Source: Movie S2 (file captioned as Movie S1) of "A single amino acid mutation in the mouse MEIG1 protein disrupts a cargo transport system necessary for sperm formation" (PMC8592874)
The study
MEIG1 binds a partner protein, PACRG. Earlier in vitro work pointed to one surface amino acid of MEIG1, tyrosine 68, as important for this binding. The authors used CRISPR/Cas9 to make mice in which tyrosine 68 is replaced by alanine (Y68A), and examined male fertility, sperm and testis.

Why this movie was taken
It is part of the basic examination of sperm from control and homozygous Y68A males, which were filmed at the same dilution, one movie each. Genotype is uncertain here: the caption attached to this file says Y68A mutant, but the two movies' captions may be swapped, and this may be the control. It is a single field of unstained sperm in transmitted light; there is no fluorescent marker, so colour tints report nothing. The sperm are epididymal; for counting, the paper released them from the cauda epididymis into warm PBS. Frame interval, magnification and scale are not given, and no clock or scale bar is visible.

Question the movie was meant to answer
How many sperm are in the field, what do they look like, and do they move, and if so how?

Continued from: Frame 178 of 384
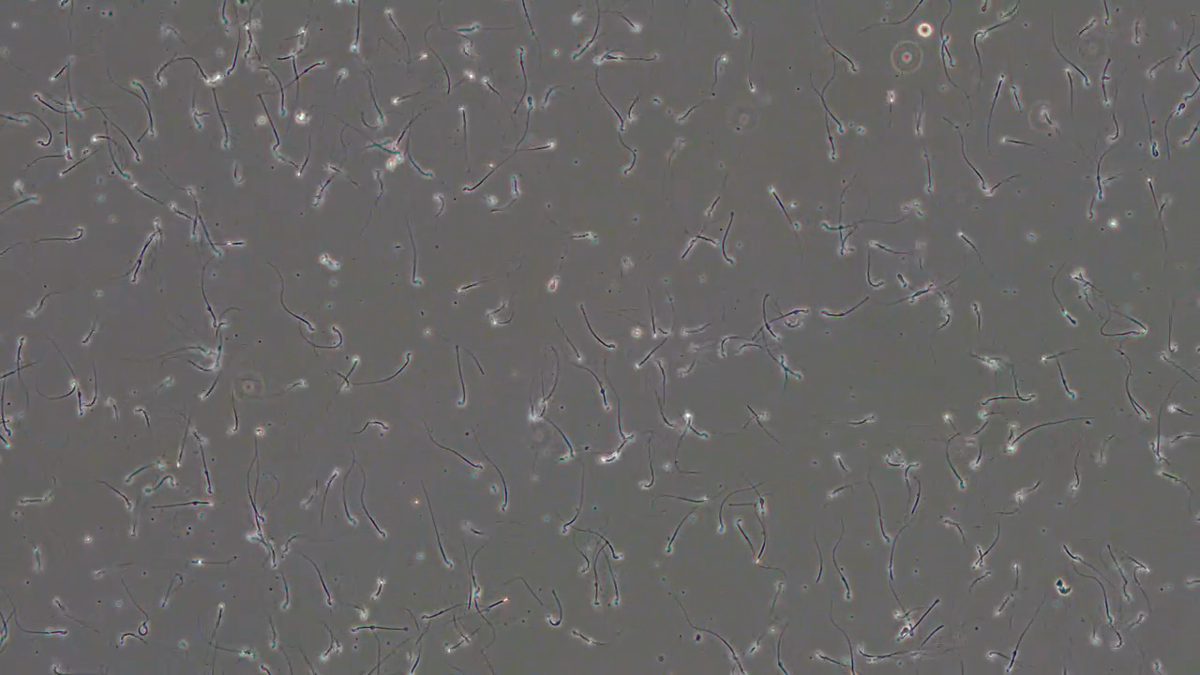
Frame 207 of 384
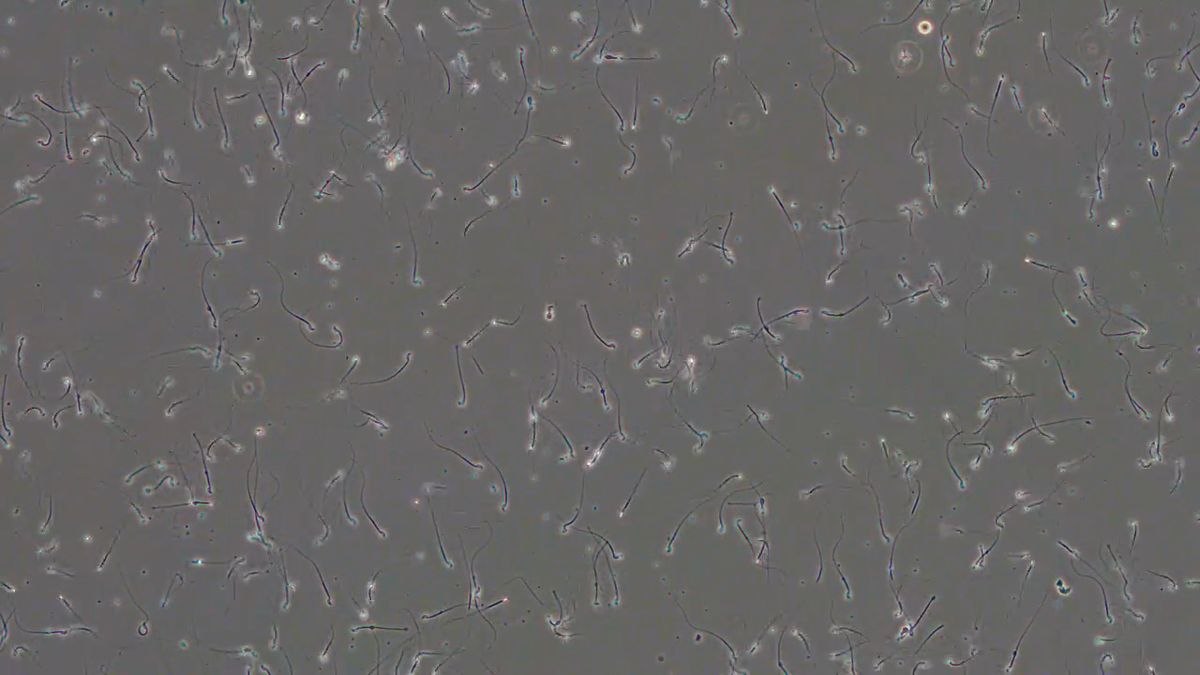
Individual sperm take different courses through the same fluid, so their flagella set their direction. The bright-headed cell that overlapped the still, curved sperm has left it behind, advancing steadily head-first by about its visible length while its midpiece goes from straight to curved and back, and has reached a clump of beating cells ahead. To the right of the still sperm, another cell swims on a course of its own. The repeated bend reversals and steady advance indicate that dynein-driven sliding is still coordinated enough to make thrust.

A bending cell runs into and overlaps the small star-shaped tangle, and another clears the cross-shaped group; both cover far more ground than the slowly creeping specks, so neither is simply carried. In the upper left, the earlier bright-headed sperm swims sideways, almost at right angles to its first course. A steady turn like this is what an asymmetric beat gives; in other work, mouse sperm that do not roll about their long axis swim in circles (PMC4354980).

In the clump, tails sweep around heads that hardly move, so these axonemes probably work against a tether or against each other. The long-tailed still sperm are unchanged. Genotype remains open.

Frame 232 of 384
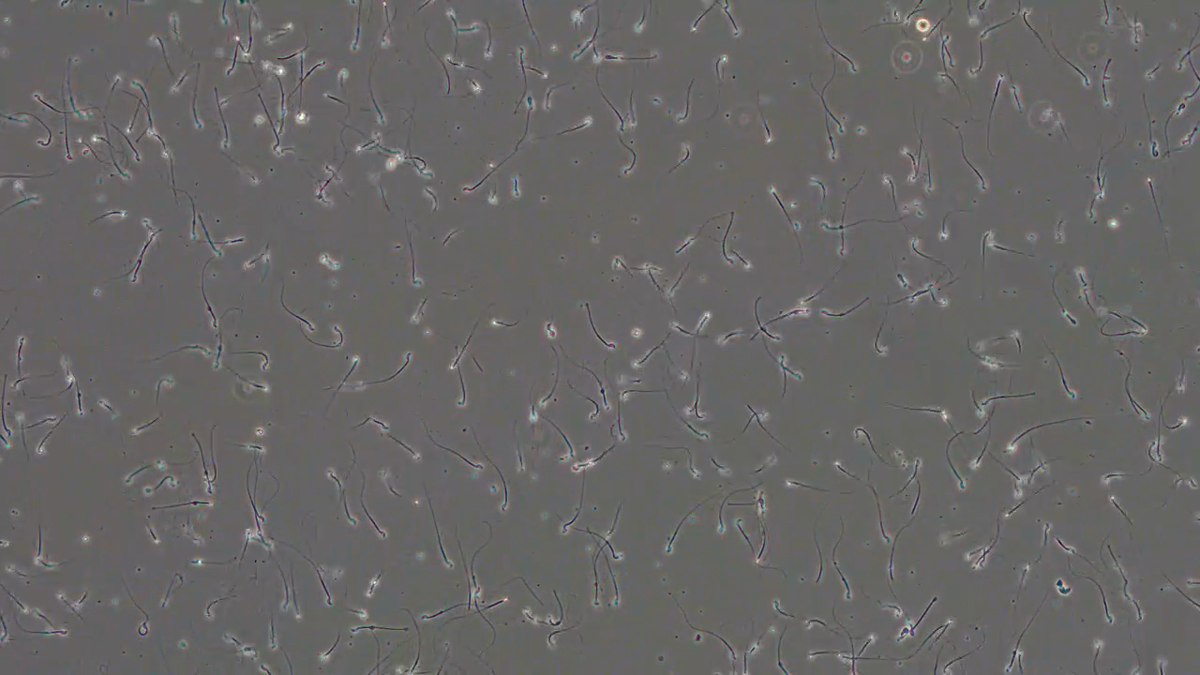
The clump ahead of the bright-headed sperm is loose, and its axonemes can produce travel as well as bending. That sperm passes through the clump head-first, its midpiece straight, hooked, then straight again. It ends about one visible length ahead, while loose specks move only about a tenth as far, so it has gained real ground in each of three intervals.

Another sperm draws out of the clump's opposite side, head-first with a bending tail, on a course roughly opposite to the first and against the creeping specks. The clump's cells were therefore probably entangled or crowded, and beating has helped separate some.

The sperm that cleared the cross-shaped group veers until its head overlaps a still, linear group. At that group's near end, a midpiece curls into a hook and retracts from view while its neighbours hold their curves, so a cell there still beats, probably held. Motility shows no visible decline; genotype remains open.

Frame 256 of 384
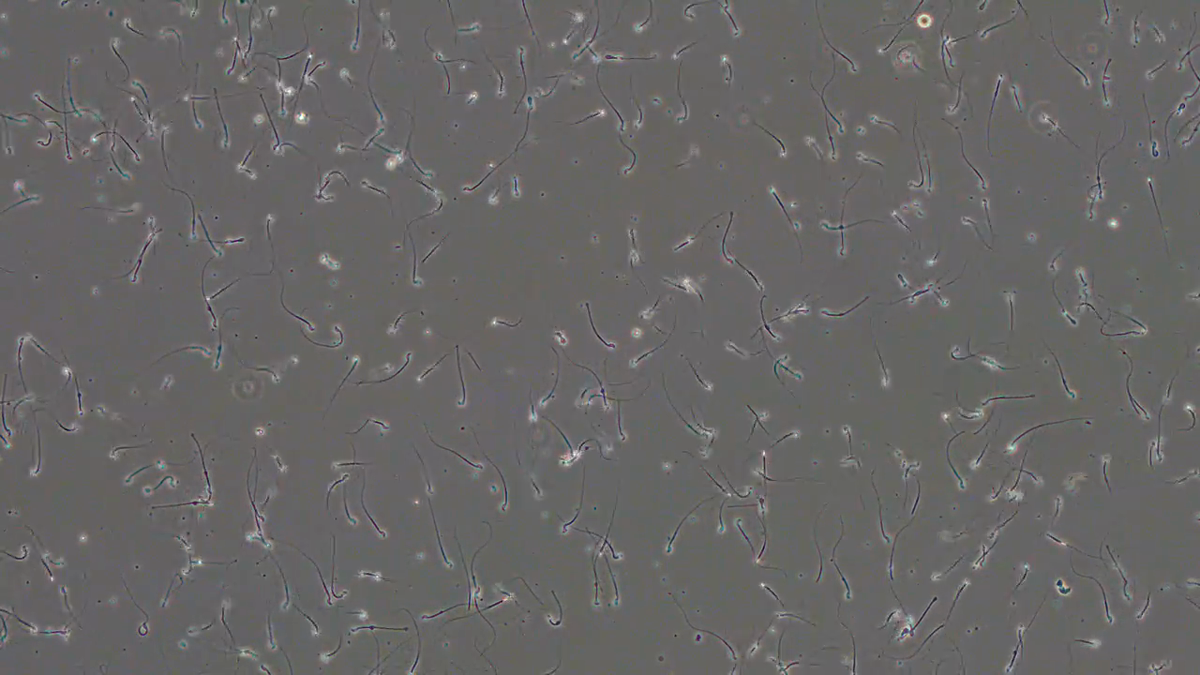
The sperm keep turning flagellar bends into net travel, and two now do so in nearly opposite directions, which one shared current could not easily explain. Near the middle of the field, the bright-headed sperm followed through the clump advances head-first while its midpiece straightens and curves, ending against bending neighbours. Its course has begun to bend to one side. To its right, a long-tailed sperm moves the other way by about half its visible length, its head swinging from side to side as its tail bends. That yaw is the expected recoil from a beating tail, so much of each cycle turns the head rather than advancing it.

Above them, another sperm curves, straightens, fades and reappears with its head nearly in place, probably held or rolling through focus. A sperm below the still curved cell creeps into line with another cell with little visible bending, but it goes against the slow speck drift, so it is probably swimming too. Rigid long-tailed cells persist beside active ones, and genotype remains open.

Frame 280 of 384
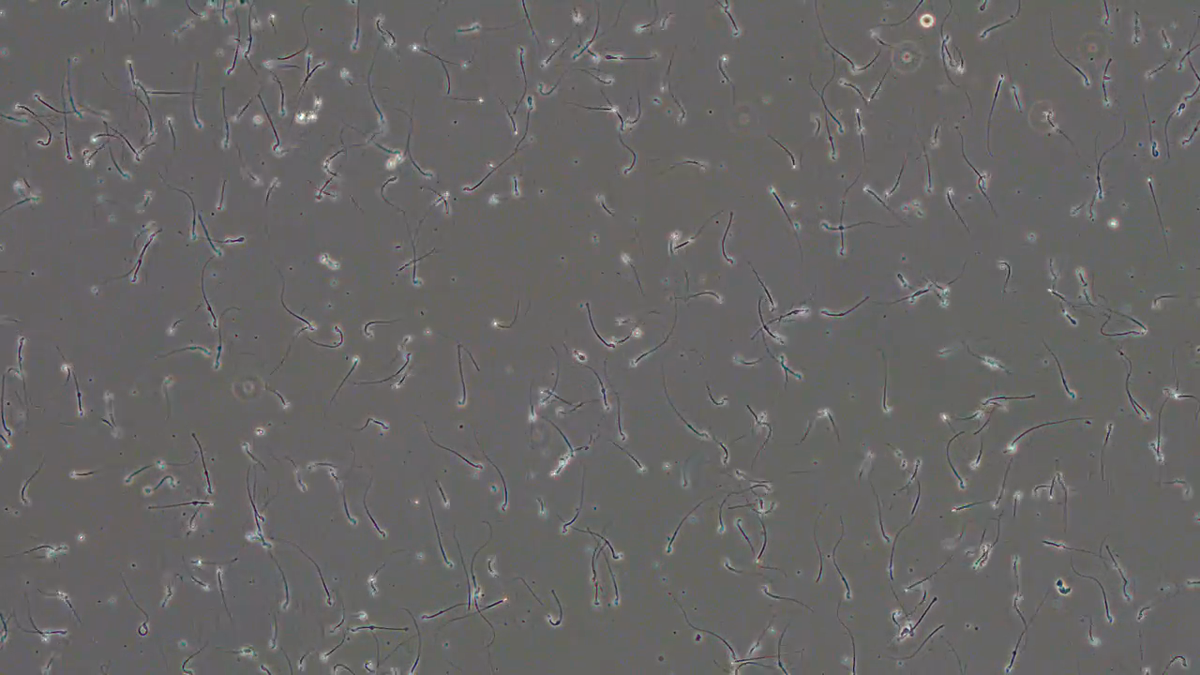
The sperm are still turning repeated bends into slow, stepwise travel. Right of the middle, one long-tailed cell's midpiece goes from straight to hooked several times while the head advances by nearly half its visible length. Such a small gain over several shape changes suggests an active but inefficient beat. The bright-headed swimmer does better, gaining most of its visible length and brushing a short still cell.

The compact bright body now glides on a new diagonal and passes the fine tail tip of a still sperm without moving it. A thin thread trails behind it in places, which supports reading it as a sperm swimming with most of its tail out of focus, and its curved path away from the creeping specks needs propulsion.

Nearby, a sperm lined up below a still, curved cell pulls away by about half its visible length, again opposite to the speck drift although its own bending is subtle. Another cell curls and straightens until it meets a still sperm's head, one more contact whose persistence is unknown.

Rigid long-tailed cells keep their curves, and genotype remains open.

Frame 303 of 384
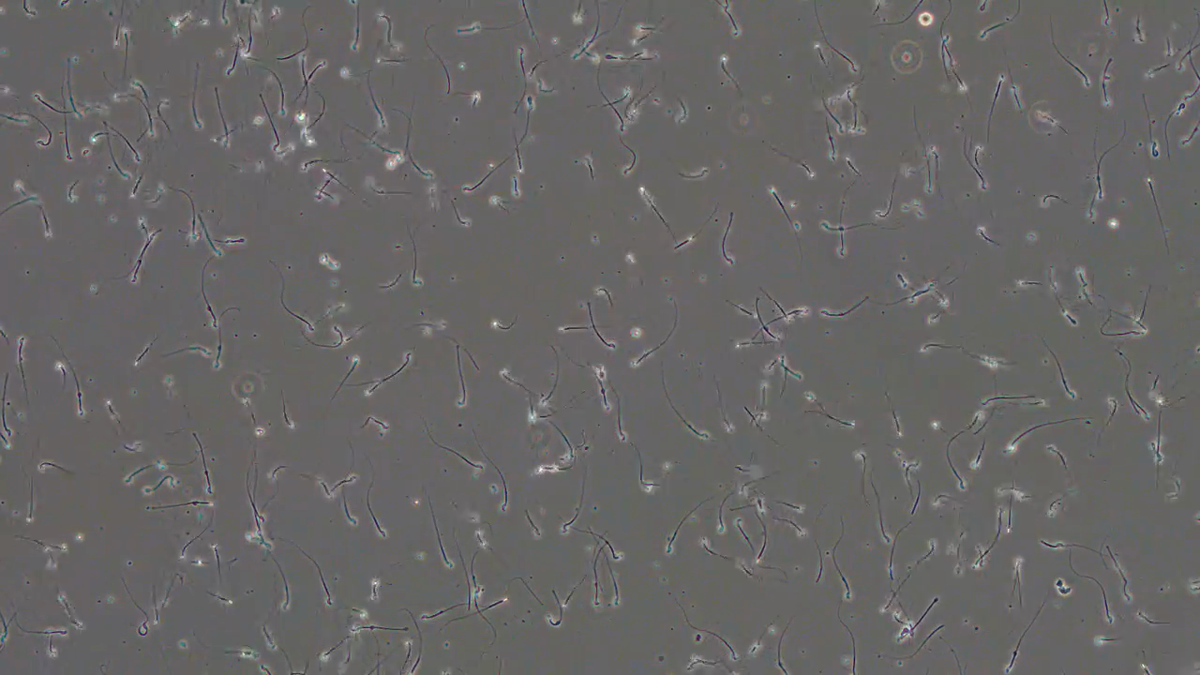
Contact holds these sperm only loosely, and several now advance much faster than the fluid drifts. Near the middle of the field, the bright-headed sperm leaves a short still cell and moves head-first by about its own visible length, its midpiece curved, foreshortened, then straight. To its left, two bending cells cross a rigid, long-tailed sperm without moving it. Free specks creep only about a tenth as far as the bright-headed sperm, and the compact bright body glides nearly the opposite way, so propulsion by dynein-driven bends explains these paths better than flow does.

From the clump nearby, another sperm emerges head-first while others keep bending inside. One sperm that had lain across an immobile cell now sits clear of it, having changed from straight to curved. These departures strengthen the idea that many contacts are passing overlaps or weak entanglements.

Motility is uneven: a bright-headed cell near the swimmers changes shape with almost no travel, perhaps held or rolling through focus. Rigid cells keep their curves, motility shows no obvious decline, and genotype remains open.

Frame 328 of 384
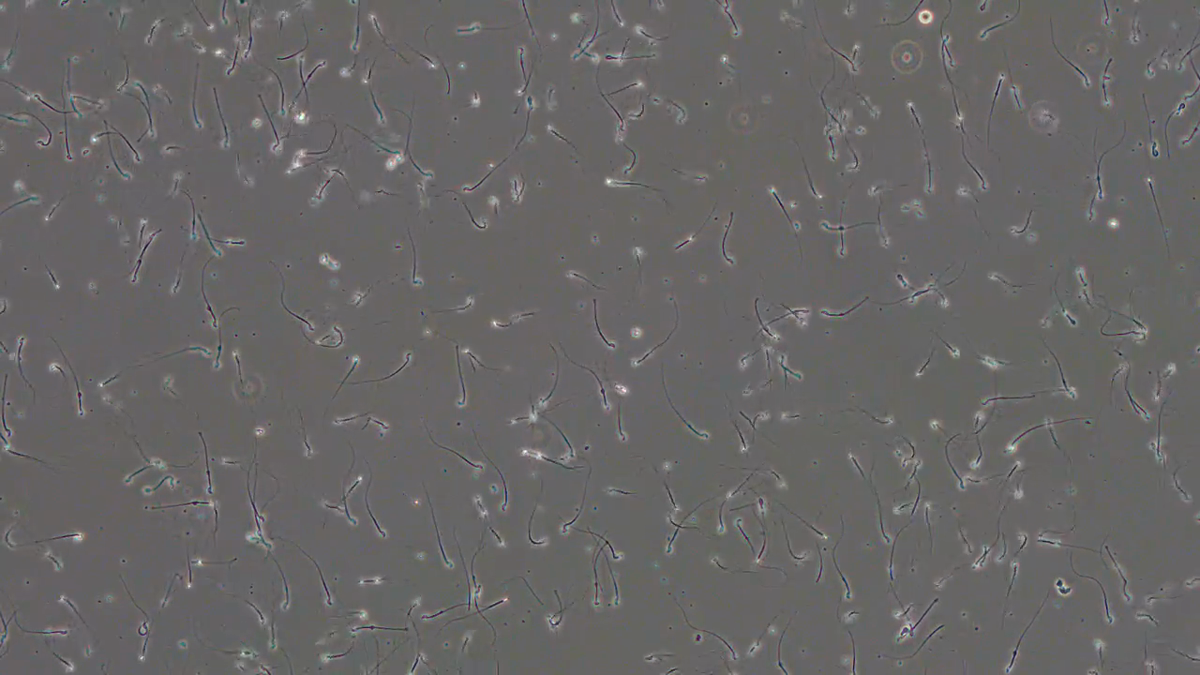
Sperm headed in different directions keep converting flagellar bending into modest travel. Right of the bright, stationary head near the middle of the field, one sperm lies against a still, curved cell. It leaves head-first, its midpiece curved, straight, then curved again, and covers about its visible length before overlapping the bright-headed cell. Free specks nearby creep only about a tenth as far, so axonemal thrust best explains this path.

The bright-headed swimmer higher up gains more than half its visible length while its body axis swings round, continuing the bend in its course. An uneven beat, or the head pushing against the neighbouring still sperm, could turn it this way. In the upper left, the earlier bright-headed sperm has come round most of a loop and now heads back across its own starting area, another sign of a beat biased to one side. Left of centre, a short-looking sperm clears a long-tailed still cell and reaches a hooked one that hardly moves; the still cell is not dragged, suggesting it is held to the glass while contact between the two is weak.

Long-tailed neighbours keep their curves. Motility shows no obvious late decline, arguing against an immediate energy shortage, but genotype remains open.

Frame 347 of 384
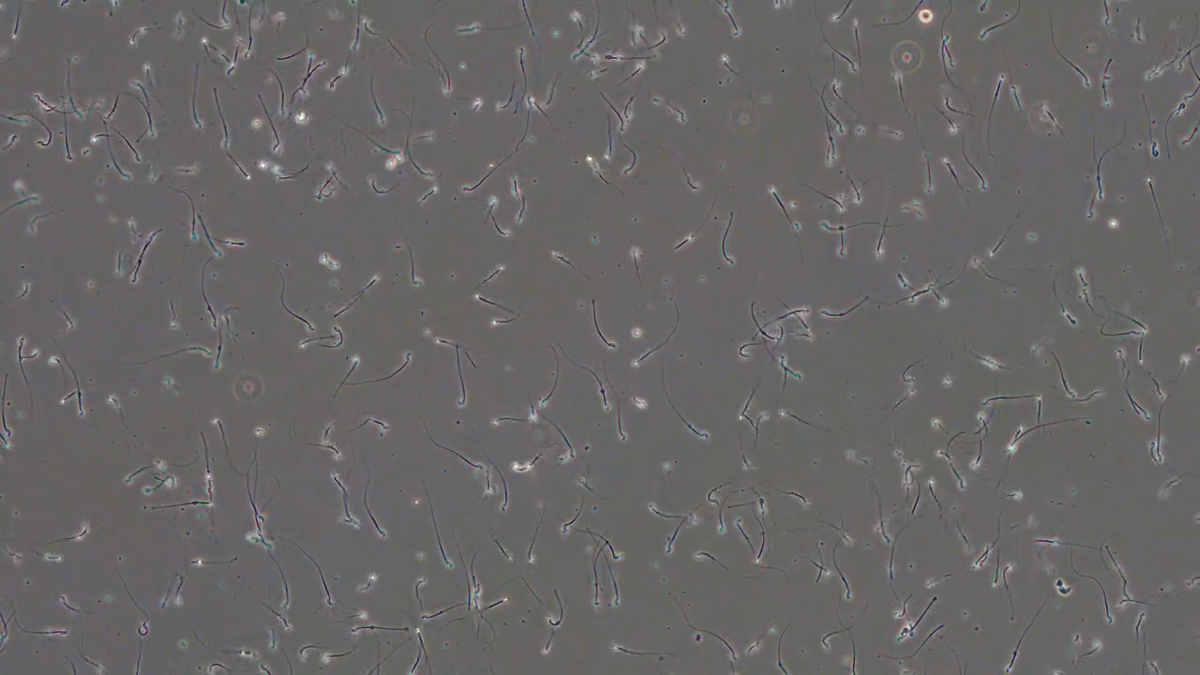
The sperm again convert bending into travel in opposing directions, and one overlap comes apart. Left of the middle of the field, what looked like one bent cell resolves into two. One backs its beat with travel, moving head-first by more than half its visible length, many times farther than the creeping specks. The other keeps its head in place as its midpiece curves and straightens, so it is probably held. Their close neighbour swims the other way by about its own visible length, hooked then straight, against the slow drift.

Just below, a sperm crosses the tail end of a still, long-tailed cell head-first without moving it, again pointing to overlap or weak contact. Higher up, a cell flexes repeatedly below a fixed head, and a paired tailless body has not moved, so adhesion to the glass can hold cells and debris alike.

Rigid long-tailed sperm keep their curves. Motility shows no clear decline; genotype remains open.

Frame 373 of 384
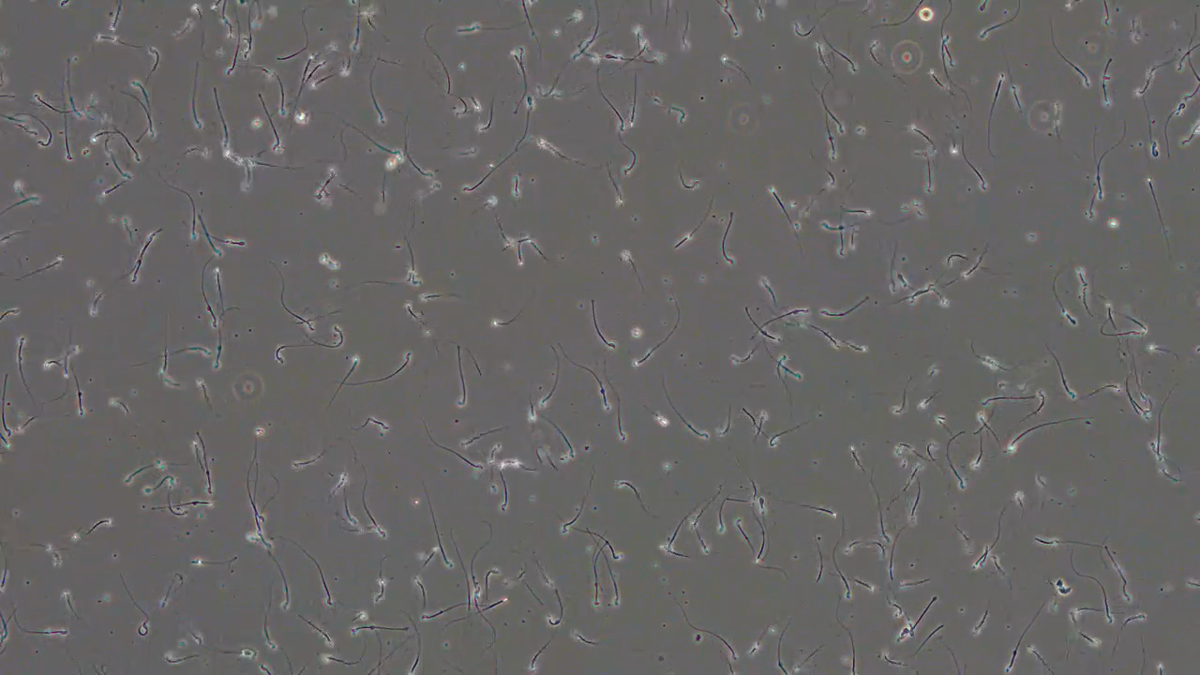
Sperm are still swimming as the movie nears its end, and their separate courses bring them together. Left of the middle of the field, a slow bright-headed swimmer reaches the head of a still, long-tailed sperm, where another bending cell already lies. A third leaves another still cell and swims head-first toward the same sperm's tail. These paths converge from different sides, and free specks creep far less, so dynein-driven thrust remains the best explanation. The meeting could be chance; nothing here shows attraction.

Higher up, other bending sperm converge into a small star-shaped group, another clump formed after release, though its persistence is unknown. Below, one sperm hooks and straightens beside a fixed, hooked cell without clear travel.

The bright-headed cell I thought held still flexes around an unmoved head, strengthening that reading. In the upper left, the circling bright-headed sperm comes back to the part of the field where it swam early on. Rigid sperm keep their curves. Motility shows no obvious late loss, but fits either control or functional Y68A sperm.

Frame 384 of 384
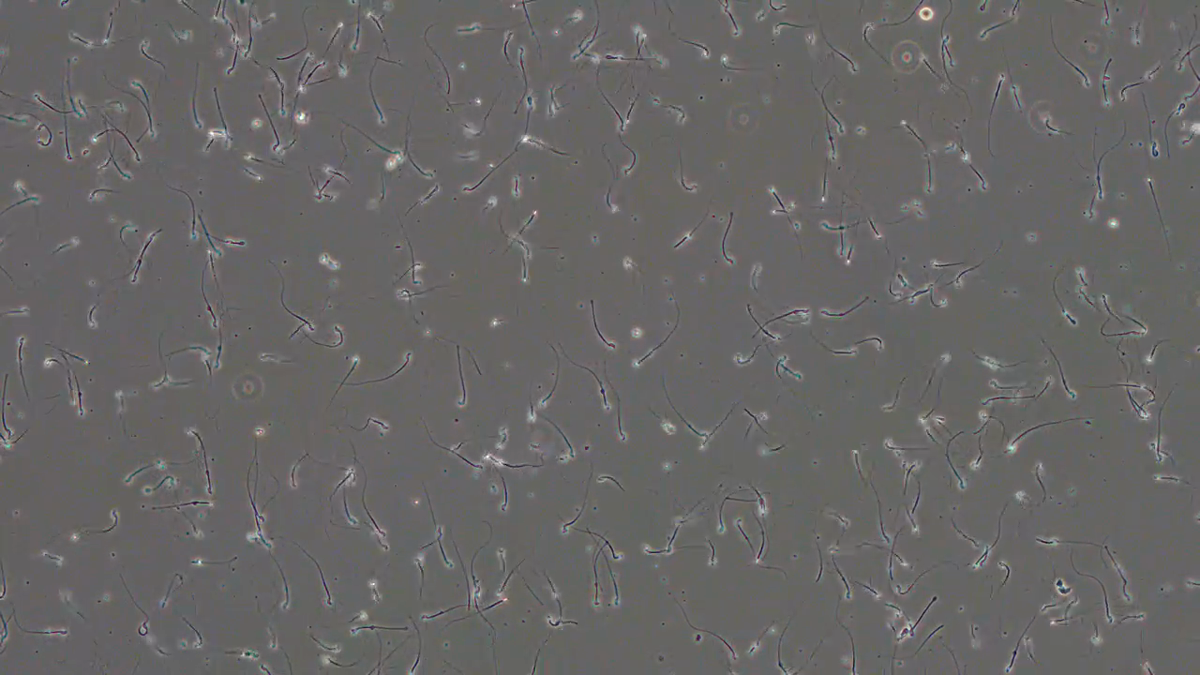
Sperm are still bending their flagella at the end, but most of the activity here is in overlapping or held cells. The swimmers that met at the long-tailed sperm's head remain there, swinging and crossing while its tail keeps its curve. The small star-shaped group also persists as its tails swing, though two of its cells now point outward and it may be opening. The picture is frozen for several frames just before the last one, so this is too short a stretch to tell adhesion from passing entanglement. From a group higher up, one sperm moves clear, another loose contact. Beside the fixed, hooked cell, a neighbour still bends with little net travel.

Overall, sperm are abundant, many look grossly normal, and movement ranges from progression through circling and flexing in place to stillness. Dynein-driven bending therefore survives in many cells. That argues against failure like complete MEIG1 loss. The companion movie shows far fewer sperm among round cells and debris, only a handful of them bending and none seen to travel, as the mutant caption describes, so this one is probably the control. It still cannot measure PACRG binding.

